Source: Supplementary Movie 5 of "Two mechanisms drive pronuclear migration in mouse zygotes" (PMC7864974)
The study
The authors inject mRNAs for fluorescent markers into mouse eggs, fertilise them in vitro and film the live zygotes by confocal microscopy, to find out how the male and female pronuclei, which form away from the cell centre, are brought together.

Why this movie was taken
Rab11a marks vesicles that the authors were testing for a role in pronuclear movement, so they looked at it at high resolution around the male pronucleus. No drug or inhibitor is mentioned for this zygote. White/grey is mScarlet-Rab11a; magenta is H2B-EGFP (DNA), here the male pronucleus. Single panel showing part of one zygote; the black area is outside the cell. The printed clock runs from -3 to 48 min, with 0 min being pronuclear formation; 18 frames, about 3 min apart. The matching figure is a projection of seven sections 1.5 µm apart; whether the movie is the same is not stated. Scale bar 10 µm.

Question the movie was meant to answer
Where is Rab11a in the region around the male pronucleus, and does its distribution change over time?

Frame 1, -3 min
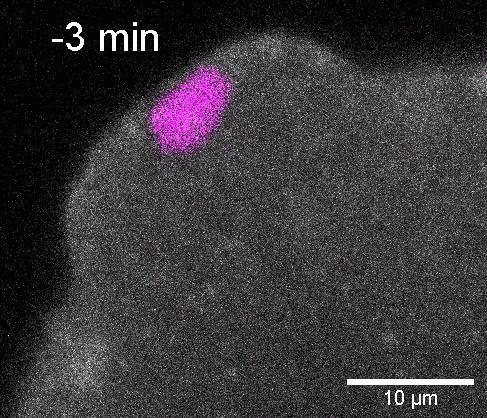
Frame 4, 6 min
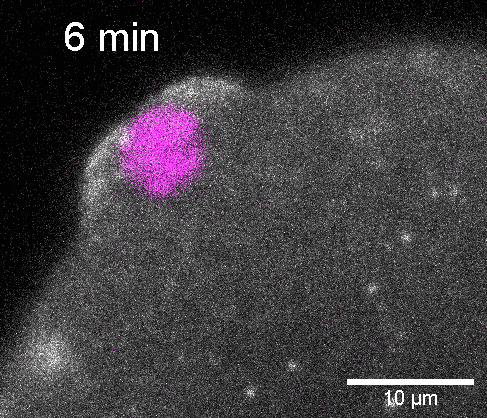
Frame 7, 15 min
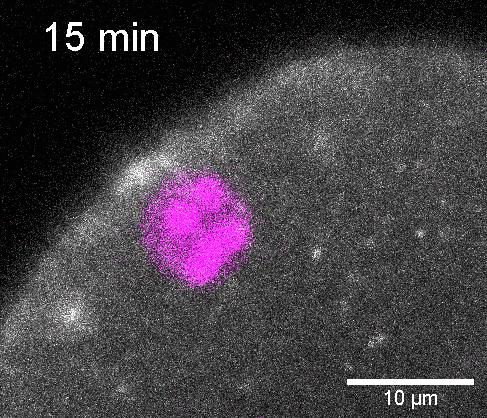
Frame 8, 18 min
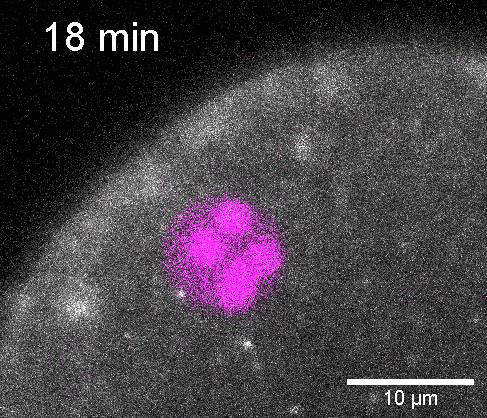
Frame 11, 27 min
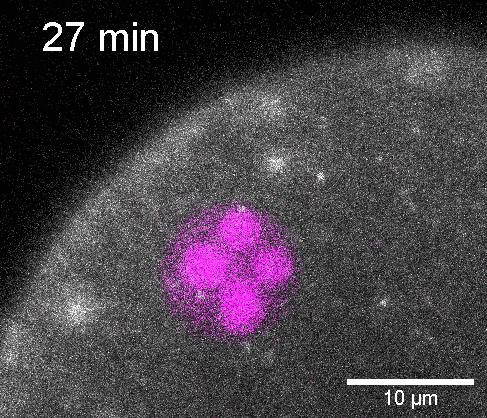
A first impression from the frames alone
Rab11a joins the cone cortex late, closes from two flanks into one patch and is lost within 3 min as the pronucleus leaves. Seen: the cone is already broad at -3 min but has little extra Rab11a. Signal rises along both flanks at 3-6 min, condenses as the cone narrows, forms one bright patch directly behind the pronucleus at 15 min and is barely above neighbouring cortex at 18 min. The pronucleus moves inward fastest from 12 to 18 min. Inference: Rab11a is tied to the contracting, resorbing phase of the cone rather than to its formation. Two flanks closing into one patch look like a section through a closing ring. The vesicles could bring actin nucleators or membrane, or retrieve surplus cone membrane by endocytosis as the surface shrinks. Passive crowding by contraction is a strong rival from 6 to 15 min, because the total excess does not clearly rise then, but it explains the onset and the abrupt loss less well.

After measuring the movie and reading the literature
Rab11a gathers on the shrinking sperm-entry bump
In one filmed mouse egg, as the bump where the sperm entered flattens, a vesicle protein brightens on its two sides, merges into one spot behind the sperm-derived nucleus and dims as that nucleus moves in; the source paper already shows most of this.

What could not be tested comes first. No movie supplied shows Rab11a together with a membrane marker, Spire2 or an endocytic dye, and the original volumes are not supplied. The cause of the brightening and of its loss is therefore open, and the Rab11a sequence is counted in 1 of 1 zygote.

When a sperm enters a mouse egg, the surface bulges into a cone that flattens as the male pronucleus moves inward. In this zygote the cone has little extra Rab11a at -3 and 0 min (peak 1.6 times cytoplasm). Two flanks brighten at 3 and 6 min, join by 9 min, shorten to 13.6 µm at 12 min, and peak at 2.86 at 15 min. Total excess shows no clear rise after 6 min in three measures; before that it rises 1.7- to 7.6-fold depending on the threshold, so recruitment is not shown. The compact spot dims in one frame, from 2.03 to 1.41 times distant cortex. Whether a wider excess remains is unresolved, because two measures disagree. The pronucleus leaves the edge fastest from 12 to 18 min, 0.76 then 0.93 µm/min. The odd outline at 0 min and the doubled edge width from 15 min mean that part of the onset and loss may come from the imaged slab.

The paper already reports the core: transient Rab11a enrichment behind the pronucleus, 22 ± 15 min in 19 zygotes, during fast migration, and a contracting ring that becomes one spot, described for Spire2. Fig. 4a appears to print these frames. Movie 6 shows the Spire2 ring closing (1 of 1). A Rab11a ring is likely but inferred.

I tested the refutation that the first reader named, a neutral membrane marker, as far as the movies allow. Of 5 MyrGFP zygotes, 1 shows a strong transient patch behind the pronucleus: the SNAP-Rab11a zygote of Movie 3, 2.36, 3.52 and 1.25 times the median rim at 0.25, 0.50 and 0.75 h, then 2.29 at 1.00 h at a fold. One (SNAP-Spire2) shows a small persistent spot, one (Movie 1) a late modest maximum of 1.5-1.8, and two (SNAP control, Rab11a-S25N) no clear patch. Sampling is every 15 min in single planes. This neither refutes nor confirms a Rab11a-specific structure; membrane crowding and endocytic retrieval both remain possible.

Deciding test: Rab11a, MyrGFP and Spire2 in one zygote, full volume, every minute. A constant Rab11a to MyrGFP ratio would favour crowding; a ratio that rises before the cone shortens would favour recruitment; a steady total after 15 min would make the loss a slab effect.

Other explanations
1. Passive crowding or folding of membrane as the main cause of the 6-15 min brightening: about 45%, compatible with the description above. For: no clear rise in total excess after 6 min in three measures; MyrGFP patch in 1 of 5 zygotes; in Movie 1 the MyrGFP cone rim goes from 0.46 to 0.97 of the other rim from 0 to 0.25 h. Against: the mean MyrGFP ratio later only reaches 1.17 (Movie 1) and 1.0 (Movie 9 control), while Rab11a peaks at about twice distant cortex; this compares a mean with a peak in different zygotes. MyrGFP maxima in Movie 1 do reach 1.5-1.8 times the median rim from 0.5 h.
2. The spot leaves the imaged slab at 18 min: about 30% as a major part of the loss. For: thin projection (about 10 µm if this is the Fig. 4a data); edge width doubles; Spire2 persists to 36 min in a 30 µm projection. Against: pronucleus and large cortical bodies stay in view.
3. Endocytic retrieval: about 15%, not excluded, no endocytic marker. MyrGFP may label surface or recycling membrane, and 4 of 5 zygotes lacked a strong transient patch.
4. Bleaching or display scaling: below 3%.

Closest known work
Nearest: PMC7864974 (source; opened in part): same structure, timing and loss for Rab11a, ring-to-spot closure for Spire2. Left as new: only the finer Rab11a numbers in one zygote and the unremarked MyrGFP patch in one zygote.
PMC2746308 (passages opened): mouse fertilization cone as an abortive polar body that regresses by pronuclear formation; the passages returned contain nothing on Rab11a.
PMC3077405 (passages opened): fly dorsal closure, Rab5 endocytosis linked to apical contraction and Rab11 recycling needed separately; other system.
PMC4833314 (abstract only): membrane delivery and endocytosis at the fission yeast contractile ring.
PMC3128265 (abstract only): Spire with Formin-2 in mouse oocytes; background.

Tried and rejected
A shallow shell gave 1.73 at 15 min, against 2.86 in a deeper band; the rim edge had blurred, so the deeper band was used, and both are reported. The first segmentation script failed. Thresholded excess after 15 min takes in brighter cortex, so distant cortex was tried; it is too noisy to decide what remains at 18 min, so my earlier statement that the wider excess takes about 6 min to go is withdrawn. The earlier 'sevenfold, hence net arrival' is also withdrawn as threshold dependent. Spire2 totals in Movie 6 are clipped and used only for persistence. Movie 7 starts too late. Movie 1 alone spoke against membrane crowding.

